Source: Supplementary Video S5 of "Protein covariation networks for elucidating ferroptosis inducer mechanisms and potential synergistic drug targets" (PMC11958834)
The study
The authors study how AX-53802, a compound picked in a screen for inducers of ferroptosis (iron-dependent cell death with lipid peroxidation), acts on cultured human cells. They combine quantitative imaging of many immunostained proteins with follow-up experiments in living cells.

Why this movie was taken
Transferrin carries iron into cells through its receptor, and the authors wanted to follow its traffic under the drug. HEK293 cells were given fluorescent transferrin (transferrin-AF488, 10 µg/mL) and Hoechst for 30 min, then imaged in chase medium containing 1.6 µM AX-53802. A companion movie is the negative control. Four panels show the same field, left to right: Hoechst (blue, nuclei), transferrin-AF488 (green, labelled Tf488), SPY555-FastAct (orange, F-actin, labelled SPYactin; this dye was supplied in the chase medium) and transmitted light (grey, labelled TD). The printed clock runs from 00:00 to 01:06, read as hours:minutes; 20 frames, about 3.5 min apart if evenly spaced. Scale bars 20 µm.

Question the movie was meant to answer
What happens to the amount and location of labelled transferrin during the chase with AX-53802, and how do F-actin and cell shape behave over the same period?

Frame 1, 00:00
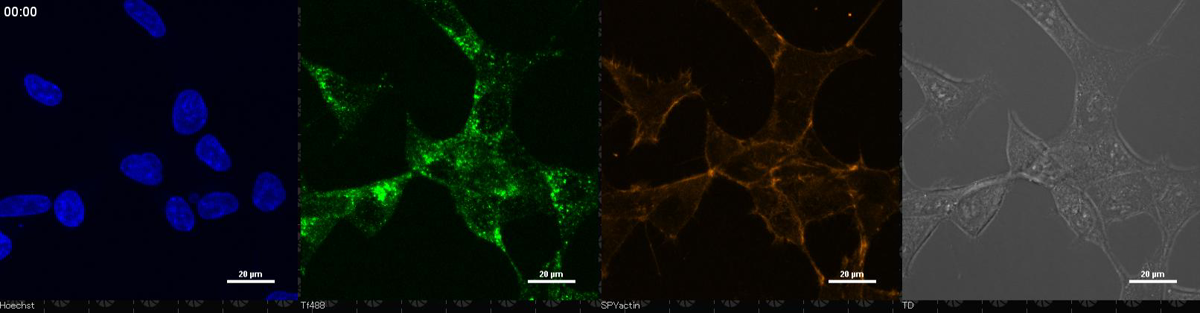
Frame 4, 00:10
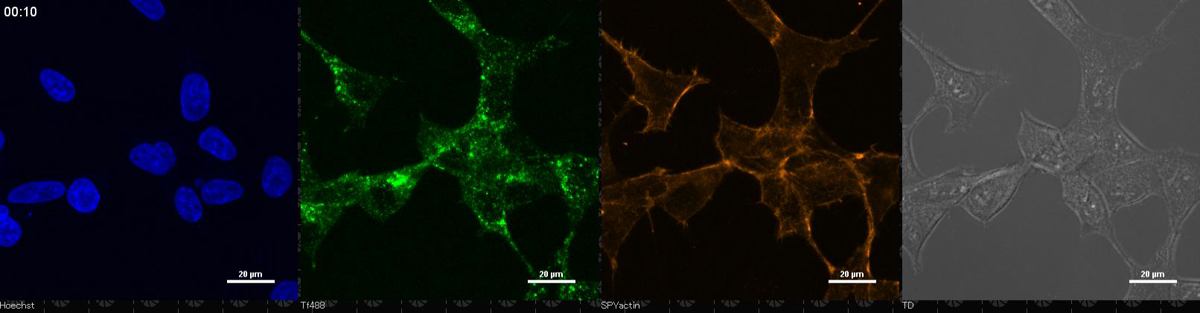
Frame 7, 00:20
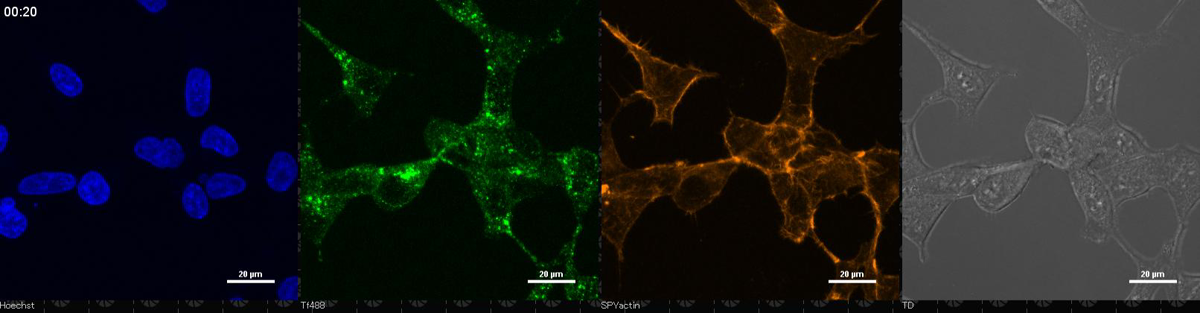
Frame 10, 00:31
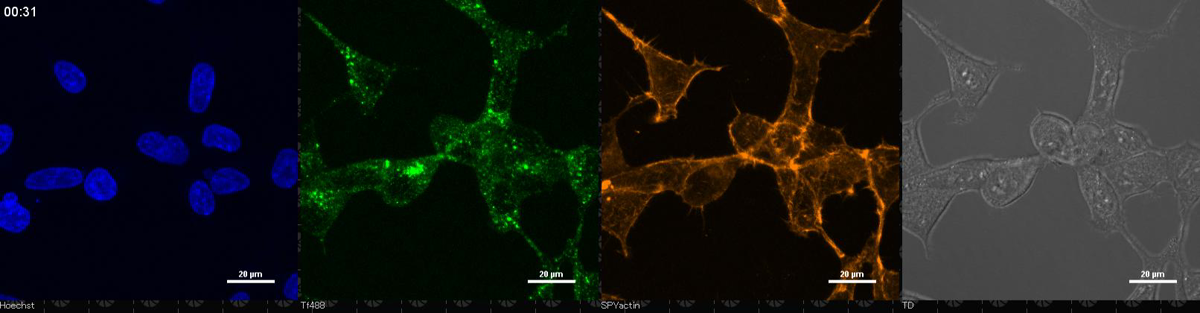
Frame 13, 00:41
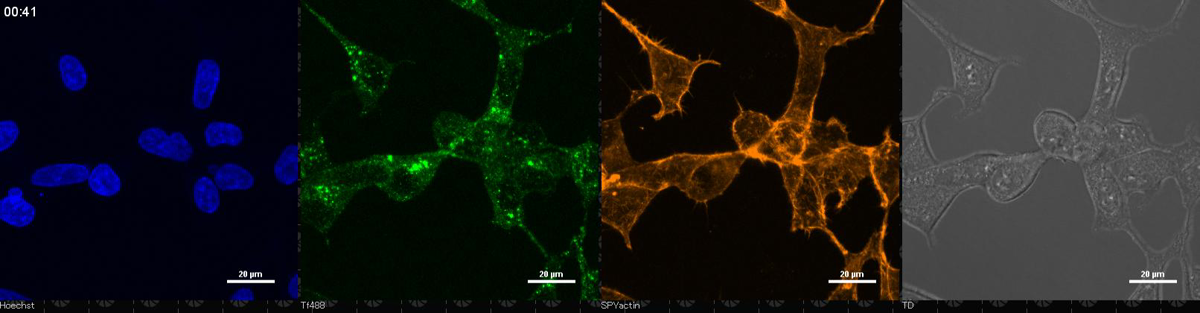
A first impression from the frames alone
Transferrin export slows across all visible pools, without one dominant trap. Seen: about 95% of the starting transferrin remains at 00:10, 84–90% at 00:41 and 72–80% at 01:06. Fine, bright and diffuse signals fall nearly together. The companion control keeps about half. Established: a trap at one station should enrich one compartment while others empty. Inference: AX-53802 slows a step shared by the fast and slow recycling routes, such as carrier formation, fusion with the surface or final release. The lag is visible by 00:20, which suggests a direct or early membrane effect. Limits are one field per condition and unknown bleaching.

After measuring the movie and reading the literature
Drugged cells release transferrin slowly; stalled step unknown
In one field of cells given the ferroptosis-inducing compound, all ten measurable cells lost less fluorescent transferrin than the nine cells in the one untreated field, but the pattern of what remained does not show which transport step was slowed.

The decisive tests for the mechanism cannot be run here: there is one drug field, one control field and no endosome marker, rescue or surface wash. What can be tested is whether transferrin, which normally returns to the surface on its receptor, stays longer in drugged cells, and whether its pattern changes.

It stays longer. Whole-field signal falls to 0.73 in 66 min under AX-53802 and to 0.45 in the control. Around tracked nuclei, 10 of 10 drugged cells retain more than 9 of 9 controls at 14, 21 and 66 min, even after subtracting a generous estimate of actin-dye leak. Contraction is not the reason: summed signal in seven non-edge cells per field ends at 0.71 and 0.43, though with slight overlap. Hoechst is steady, and at matched exposure bleaching cannot exceed the drug field's own 27% loss. The gap in rate is widest in the first 10 min and narrows later.

On average the pattern is nearly kept. Zones next to and away from nuclei end at 0.75 and 0.76, and field contrast rises less than in simulated traps. But three results go against a firm "all pools alike". Spot contrast rises by over 10% in 6 of 10 drugged cells, and in 4 of 9 controls. The near-nuclear zone outlasts the outer zone in 5 of 10 drugged cells but 1 of 9 controls. Crosstalk subtraction brings drug contrast into the simulated-trap range, although the control's rises as well.

Proportional fading is therefore not a mark of the drug, and it does not locate the block. Pools that exchange cargo fall together when a single exit is slow (inference). A step shared by fast and slow routes is possible but untested.

The paper already reports and plots the slowing (Fig 4E), describing label near the nucleus. Its TfR1 aggregates (Fig 4D) brighten from 30 min, with readings of 0.94 to 1.01 at 15 to 25 min (Fig S8), later than the 14 min divergence here. Doses and experiments differ, and GPX4 aggregates start earlier, so this timing is only a lead. Elsewhere, loss of fusion proteins left transferrin at cell tips and actin disruption left it in enlarged endosomes; I noted neither pattern here but did not score them.

Verdict: retention is confirmed in this pair of fields and already published; absence of a dominant trap is true on average but not established per cell; the mechanism is undetermined.

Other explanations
1. Partial near-nuclear or endosomal trap. For: Fig 4E late images show perinuclear dots; 5 of 10 drugged against 1 of 9 control cells keep relatively more near the nucleus; contrast rises in 6 of 10; crosstalk subtraction brings field contrast into the simulated-trap range. Against: field averages 0.75 and 0.76; control contrast rises as well (p=0.78); cluster falls to 0.68. 0.35.
2. Bleaching or focus difference. For: movie exposure settings not found. Against: Hoechst steady (30.0 to 29.9; 36.3 to 34.9); at matched exposure bleaching cannot exceed the drug field's own 27% loss. Whole cause 0.05.
3. Contraction under drug and spreading in control (mask 51,052 to 56,326 px). Against: summed signal in non-edge cells still differs, 0.71 and 0.43. Whole cause 0.05; contributor 0.4.
4. Actin-dye leak into green. Against: 0.61 and 0.37 after the larger subtraction. Whole cause under 0.03; contributor 0.4.
5. Drug-induced actin change impairing sorting. Dye is in both movies so is not enough alone; untested. 0.15.
6. Chance difference between the two fields. Not excluded by this pair; the paper's assay makes it unlikely. 0.07.

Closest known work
PMC11958834 (source, opened): nearest. Same slowing, plotted in Fig 4E; it describes near-nuclear persistence and does not separate pools. What is left as new: only the timing (14 min, before TfR1 aggregate intensity rises) and the absence of drug-specific redistribution on average, both from one field. PMC4571095 (opened): SNAP23 or VAMP2 loss delays transferrin recycling in HeLa, with cargo at cell tips and less near the nucleus; same delay, different residue. PMC3098849 (opened): latrunculin B leaves transferrin in enlarged early endosomes at 30 min; same retention, different agent and shape. PMC2533098 and PMC4336558 (not opened, search openings only): myosin-Vb tethering and EspG each slow transferrin-receptor traffic. Eight searches found no other study of transferrin export under a GPX4 inhibitor; the search was limited.

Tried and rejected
Watershed whole-cell integrals (jump when cells touch or enter). Absolute-threshold spot classes (members switch class while fading: fine 1.39, bright 0.62). First collar run with a false zero-baseline cell (removed). Summed collar signal in edge cells (e.g. drug cell 13 reads 2.23, cell 2 reads 0.32; excluded). Brightest-window tracking of cell 8 puncta and of control clusters (tracker wandered). Actin-only filopodia as a crosstalk test (green 4.1 to 3.5 as orange rose, but the pixels change). A first per-cell crosstalk run stopped on a code error and was redone.

